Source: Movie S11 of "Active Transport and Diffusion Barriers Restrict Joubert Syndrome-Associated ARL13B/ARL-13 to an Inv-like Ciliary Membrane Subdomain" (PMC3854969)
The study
The authors use C. elegans sensory neurons and mammalian cells to ask how the ciliary membrane-associated small GTPase ARL-13 (human ARL13B, linked to Joubert syndrome) is targeted to and kept in part of the cilium, and what intraflagellar transport (IFT) and transition zone genes do in it.

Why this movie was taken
It is part of a fluorescence recovery after photobleaching (FRAP) series in living, immobilised early adult worms. ARL-13::GFP (shown in greyscale) is filmed in phasmid (tail) neuron cilia. In this set, both the ciliary signal and the signal at the periciliary membrane, at the base of the cilium, are bleached with a 488 nm laser. Five panels, left to right, labelled by mutant: dyf-13 (IFT-B-associated), nphp-4 (transition zone), dyf-13;nphp-4 double, mks-5 (transition zone), xbx-1 (IFT-dynein). Spinning disk microscope; the first frame is labelled prebleach, the last 1200 s. The methods list images just after bleaching and at 15, 30, 60, 120, 180, 240, 300, 600, 900 and 1200 s, so frame spacing is uneven. Caption scale bars 2 µm.

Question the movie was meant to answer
After both ciliary and periciliary ARL-13::GFP are bleached, does signal return from elsewhere in the neuron over 20 min, and does this differ between mutants?

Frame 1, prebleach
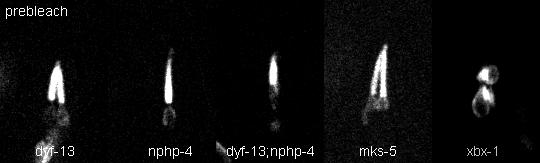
Each phasmid on the worm's tail houses two sensory neurons, PHA and PHB, whose dendrites end in paired cilia. ARL-13 is a small GTPase held on membrane by lipid anchoring; in wild-type worms it concentrates in the middle segment, beyond the transition zone, and is scarce at the periciliary membrane. IFT carries cargo along the axoneme, while transition zone proteins form a gate that limits membrane exchange at the base.

Before bleaching, the mutants still concentrate ARL-13::GFP in cilia, but a pool also lies at the base. In dyf-13, two brightly labelled cilia converge at their tips above faint periciliary membrane. In nphp-4, the ciliary signal forms a single rod, probably two overlapping cilia, above a ring-like periciliary outline. The double mutant's strong signal is short, with weaker signal trailing proximally. In mks-5 the periciliary signal is readily seen beneath both cilia. The xbx-1 cilia look most abnormal, with compact bright patches and rounded membrane outlines, consistent with swelling when dynein-driven retrograde IFT is lost.

Bleaching both pools will remove the nearby reservoir, so any recovery must come from farther away, by dendritic delivery or new synthesis, or from incompletely bleached protein. Exchange cannot be judged yet.

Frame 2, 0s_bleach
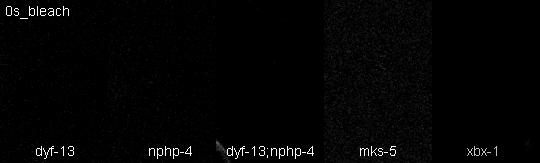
The neurons have not lost their cilia or their ARL-13. The laser has destroyed the GFP fluorophore, leaving dark ARL-13 presumably still on the same membranes. In all five mutants, both the ciliary and periciliary signals fall to background, even in the compact xbx-1 patches, so little fluorescent protein remains there to redistribute.

In dyf-13, the bright material proximal to the periciliary membrane also disappears. If it belongs to the distal dendrites, the bleach removed part of the next supply too, and fluorescent ARL-13 would have to come from farther up the dendrite or the cell body. The patch at the edge of the double-mutant panel persists, though dimmer, so some fluorescent material outside the target survived; whether it belongs to these neurons is unclear.

Because dark ARL-13 probably still occupies the cilia, recovery will require bright molecules to replace it or be added to it. This frame sets the baseline, and no genotype difference can be read yet.

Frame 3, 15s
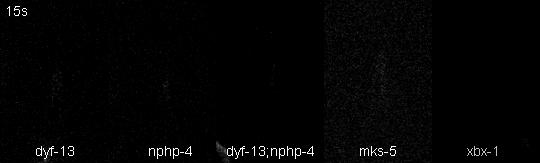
A trace of fluorescent ARL-13 is back within 15 s in some neurons, but at no more than about 3% of the prebleach ciliary level it is far too little to count as refilling. In mks-5 two faint strands already follow the paired cilia, and dyf-13 and nphp-4 show weaker flecks there. Weak signal also returns in the material proximal to the dyf-13 cilia. The double mutant has at most a hint, and xbx-1 stays dark, although the black cut-off in those two panels could hide an equally faint trace.

New synthesis is unlikely on this timescale, because translation, GFP maturation and travel from the cell body take much longer. Bright molecules just outside the bleached zone could have diffused in along the membrane, or some GFP may have left a reversible dark state, which GFP can do within seconds in living cells (PMC4169462). The surviving patch beside the double-mutant cilia hardly changes, so that worm gives no clear sign of refocusing, but each panel is a different animal.

The signal is too weak to compare cilium with periciliary membrane, and the noisier mks-5 panel prevents ranking the genotypes. Only a continued rise would indicate resupply.

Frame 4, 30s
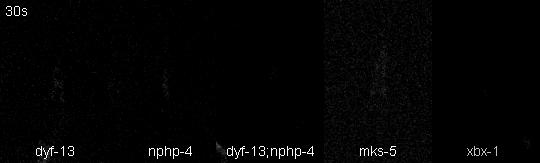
The neurons have gained very little fluorescent ARL-13 over these 15 s. In dyf-13 and nphp-4, the flecks along the cilium are slightly more distinct, and in mks-5 the small gain lies along the cilia, which splay toward their bases as the pair did before bleaching. The double mutant still has only a trace, and xbx-1 has an isolated speck on what was the brighter part of its proximal patch.

In dyf-13, the weak signal in the material proximal to the periciliary membrane is slightly stronger than at 15 s, and the periciliary membrane itself now rises just above background. If the proximal material is distal dendrite, bright ARL-13 may be spreading back along the dendritic membrane from unbleached stretches, which would be the first step in restocking the base. That remains a guess, because the gain is tiny.

The patch beside the double-mutant cilia has dimmed by about a third since 15 s, so imaging bleaching or focus drift in that worm can change signal by more than any recovery seen in it. Any rapidly mobile pool therefore looks small, and the genotypes still cannot be ranked.

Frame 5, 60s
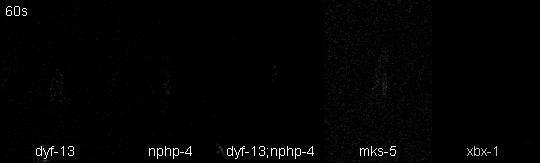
A minute after bleaching, the neurons have still not resupplied their cilia. A lipid-anchored protein that moves freely should cross a few micrometres of membrane in roughly tens of seconds, so a rich bright pool in the adjoining dendrite would probably have begun to show by now. The near dendrite therefore probably holds little mobile ARL-13, or delivers it slowly.

In mks-5, the weak signal keeps its two strands, stronger toward the ciliary base, as expected for the paired cilia. Entry from the base through a weakened transition zone would fit, but so would residual protein or a small focus change. In dyf-13 and nphp-4, the traces hold without a clear gain, and the double mutant has a slightly clearer fleck. The xbx-1 speck is gone, but because it lay on the ciliary patch and that panel's background is cut off to black, it may be faint ciliary ARL-13 dropping below the cut-off.

The material proximal to the dyf-13 cilia has faded again, which weakens my earlier suggestion of dendritic restocking, although that panel's background fell at the same time. Genotype differences remain unresolved.

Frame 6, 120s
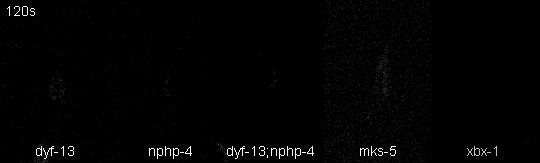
Two minutes after bleaching, the neurons still have not refilled their cilia, even though this interval is as long as all the earlier ones combined. A rapid influx should have left an obvious gain by now. In dyf-13, the weak ARL-13::GFP gathers slightly toward the proximal part of the paired cilia. Entry from the base would produce that pattern, but the change is close to the noise and needs to persist.

In nphp-4 the trace is, if anything, weaker, the double mutant keeps a barely visible fleck, and xbx-1 remains dark. The mks-5 cilia are at most slightly brighter than at 60 s. Their two strands are blurred but still separable, so ARL-13 remains in the paired cilia rather than as a diffuse haze, while the periciliary signal beneath them is no stronger. At this point a small residual or early-returning pool fits as well as continuing slow entry through a leaky transition zone.

Slow dendritic supply is the likely limit, although a scarcity of bright ARL-13 upstream would look the same.

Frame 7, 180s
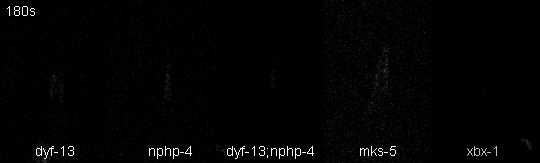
Three minutes after bleaching, the neurons show no substantial refilling of their cilia with fluorescent ARL-13. The dyf-13 signal now lies along two faint strands, matching the paired cilia, without becoming brighter; the proximal gathering I noted at 120 s did not persist and is poor evidence for entry from the base.

The nphp-4 trace is clearer along the cilium, but it had weakened at 120 s and that panel's background rises with it, so this may be fluctuation rather than import. In mks-5, the two strands continue and one extends faintly toward the base, where periciliary signal is now above background. The ciliary signal is about half again as bright as at 15 s, a first hint of slow gain in these cilia, though still under 5% of the prebleach level. The double mutant's fleck is slightly stronger.

The xbx-1 cilia remain essentially dark while the patch well away from them, faintly visible before bleaching, brightens strongly, probably as unbleached material moves into focus. Any resupply from the rest of the neuron is thus slow wherever it can be read, with no reliable ranking yet.

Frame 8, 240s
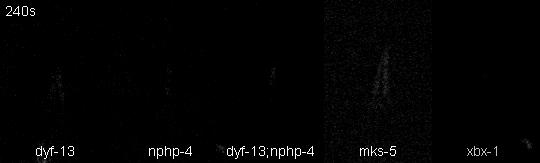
Four minutes after bleaching, the neurons have still returned only a small fraction of their ciliary ARL-13::GFP, but mks-5 is now gaining. Its two strands, converging toward the tips, are about twice as bright as at 15 s, and the gain cannot come from a rising background, which is lower now than then. They still hold only about 6% of the prebleach level, so supply is slow.

ARL-13 in mks-5 brightens along the cilia rather than as a bright front at the base. Slow entry followed by faster spread within the cilium would give this pattern; better focus on a residual pool remains possible, but must explain a rise built over several minutes.

The nphp-4 trace has faded again, supporting fluctuation over import. The dyf-13 cilia stay faint and the material proximal to them is little changed; if that is dendrite, a bright pool there has not yet refilled the cilia. The double mutant's fleck is clearer again, continuing a small rise since 30 s. In xbx-1 a barely detectable fleck lies on the distal ciliary patch, so its cilia may not be completely empty.

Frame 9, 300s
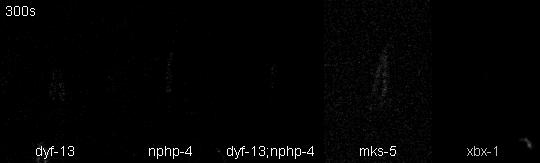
Five minutes after bleaching, the neurons still hold only a trace of fluorescent ARL-13 in their cilia, with no rapid influx in any mutant. In mks-5, the paired strands hold the level reached at 240 s. The periciliary membrane below them is dim but not empty: it has regained roughly 4% of its own, much weaker prebleach signal, a fraction close to that in the cilia. It has not grown as the cilia brightened, so no visible pool is building up at the base to feed them.

In nphp-4, a thin rod is now clearer, but it lies farther distally than at 240 s and its proximal end is missing. The tail has probably shifted or refocused, so the change does not establish import. The rod shows no front advancing from the base, but rapid spread within the cilium could hide one.

The dyf-13 strands remain faint, and the double mutant's fleck has dimmed, so part of its gain at 240 s was probably fluctuation. The xbx-1 cilia keep only the barely detectable distal fleck. Supply from the rest of the neuron still looks slow, and these traces do not support a genotype ranking.

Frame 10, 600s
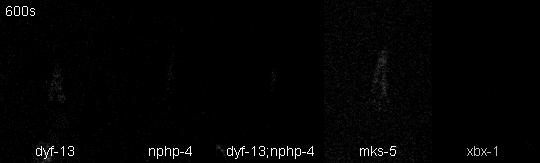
Ten minutes after bleaching, the neurons still have not restored their ciliary ARL-13, although this interval doubles the time available for dendritic delivery. In dyf-13, the weak signal is fuller and again outlines two cilia converging distally, with some bright material proximal to them. Slow import could produce this, but cilium, periciliary region, proximal material and panel background all rise together, so a change in focus or signal level is at least as likely. The gain must last to count.

In mks-5, ARL-13::GFP has risen a little further, to about 7% of the prebleach ciliary level and more than twice its 15 s level, with a faint haze continuing at the base. A gain sustained this long makes slow supply more likely than noise, although focus cannot be excluded. The nphp-4 rod has faded and still sits farther distally than at 240 s, which argues against a steady gain. The double mutant keeps its fleck.

The xbx-1 cilia are dark again, and the patch away from them has all but vanished, probably through focus drift. Their darkness alone therefore cannot prove that import is absent.

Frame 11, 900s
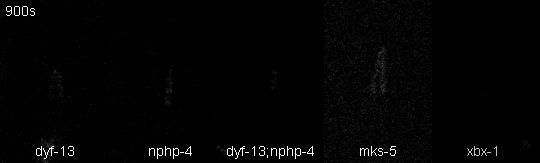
Fifteen minutes after bleaching, the neurons have still not rebuilt their ciliary ARL-13. In dyf-13, the fuller signal I noted at 600 s has thinned to two weak strands, so it was probably not lasting import. Material near the proximal edge stays bright; if it is distal dendrite, bright ARL-13 can sit a few micrometres away without refilling the cilia, but the dark gap between them makes that link uncertain.

In nphp-4, the rod is brighter and lies closer to the base than at 600 s. Both its distal and proximal ends have moved that way, back to where the cilium lay earlier, so the tail has probably shifted back rather than ARL-13 advancing from the base. The brightness gain must persist to count as entry. The mks-5 cilia hold about the same signal in two clear strands, and the weak periciliary signal below them is also unchanged, so no growing pool appears at the base.

The double mutant keeps faint flecks. In xbx-1, a barely visible speck appears on the proximal ciliary patch, where specks also appeared at 30 and 180 s, as the distant patch returns. It may be a little ciliary ARL-13 brought back into focus, and is not evidence of import.

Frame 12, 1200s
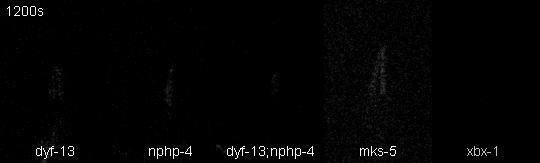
Twenty minutes after bleaching, the neurons have returned only a small fraction of their ciliary ARL-13::GFP, so the rest of the cell resupplies it slowly wherever recovery can be read. The most sustained gain is in mks-5, whose paired strands reach about 8% of the prebleach level, more than twice that at 15 s, over a weak haze at the base. In nphp-4 the rod has lasted since 900 s and brightened to about 5%, which makes slight late import plausible, though unproven because earlier traces came and went. Saturated prebleach cilia make these fractions upper estimates.

The dyf-13 strands stay near 3%, and the proximal material extends toward them, but a dark gap remains. The double mutant's flecks line up along a short cilium at under 2%, slightly more than in the first minute. The xbx-1 cilia are essentially dark, but the distant patch has gone again and the panel's background is cut off, so faint return could be missed.

Any rapid ciliary recovery after bleaching the cilium alone would thus probably draw on the periciliary pool. This movie lacks that comparison and a wild-type control, and one unevenly displayed animal per genotype does not support ranking the mutants.

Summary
PHA and PHB neurons concentrate lipid-anchored ARL-13 on their ciliary membranes. IFT and the transition zone gate help keep it there, and wild-type worms have little at the periciliary membrane. Before bleaching, all five mutants kept a strong ciliary pool, with additional protein near the base in most; xbx-1 membranes were rounded, as expected for swelling without retrograde IFT.

At 0 s the laser removed fluorescence from both pools, presumably leaving dark ARL-13 in place. By 15 to 30 s, faint signal marked mks-5, dyf-13 and nphp-4 cilia, too early for new synthesis. From then to 1200 s, mks-5 rose slowly along its paired cilia, from about 3% to 8% of the prebleach level. The nphp-4 rod fluctuated, then brightened to about 5% at 900 to 1200 s; dyf-13 stayed near 3% apart from a brief rise at 600 s. The double mutant crept up to under 2%, and xbx-1 showed only passing flecks on its ciliary patches. The neurons therefore probably exchange ARL-13 slowly between these distal pools and the rest of the cell.

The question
The movie answers this partly. Less than about a tenth of the ciliary or periciliary ARL-13::GFP returns within 20 min in any mutant, and saturated prebleach cilia make even that an upper estimate. Distant parts of the neuron do not rapidly restock the cilium. The companion movie with only the cilium bleached supports a nearby source in dyf-13: its ciliary signal returns to about a fifth within 5 min as periciliary signal falls from about two thirds to a fifth of its start. There, mks-5 and nphp-4 recover only about 5%, similar to here. In another IFT-B mutant, che-2, a whole-neuron companion view shows ARL-13 at the cilium and distal dendrite but little along the remaining dendrite or cell body, so upstream supply may be scarce.

Differences between mutants are not resolved. mks-5 has the clearest sustained gain, but starting brightness and focus differ, and the cut-off background in the double mutant and xbx-1 hides faint return. Early signal may include reversible GFP darkening, and imaging itself may bleach arriving protein. Wild type and replicates are missing.

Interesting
First, mks-5 cilia brighten steadily while their periciliary signal stays flat at about 5% of its own starting level (15 to 1200 s). Arriving ARL-13 could pass a weakened gate and be captured in the cilium; slow refocusing is an alternative. Confidence in the rise is moderate, in the cause low. Photoconvertible ARL-13 activated in the dendrite would separate these.

Second, dyf-13 has bright material proximal to its cilia at 1200 s, across a dark gap. ARL-13 in the che-2 distal dendrite makes dendrite a reasonable identity here, and the protein may be stalled or carried on vesicles. Confidence is low, because gut autofluorescence or another structure is possible. A dendritic membrane marker and fast imaging of ARL-13 would test it.

Third, before bleaching, xbx-1 concentrates ARL-13 in patches on part of its rounded membranes, and the companion xbx-1 worms show similar bright areas beside rounded outlines. This could mark a membrane domain or retention along a distorted axoneme; overlapping membranes are an alternative. Confidence is low to moderate. Three-dimensional imaging with membrane and axoneme markers, plus electron microscopy, would distinguish them.

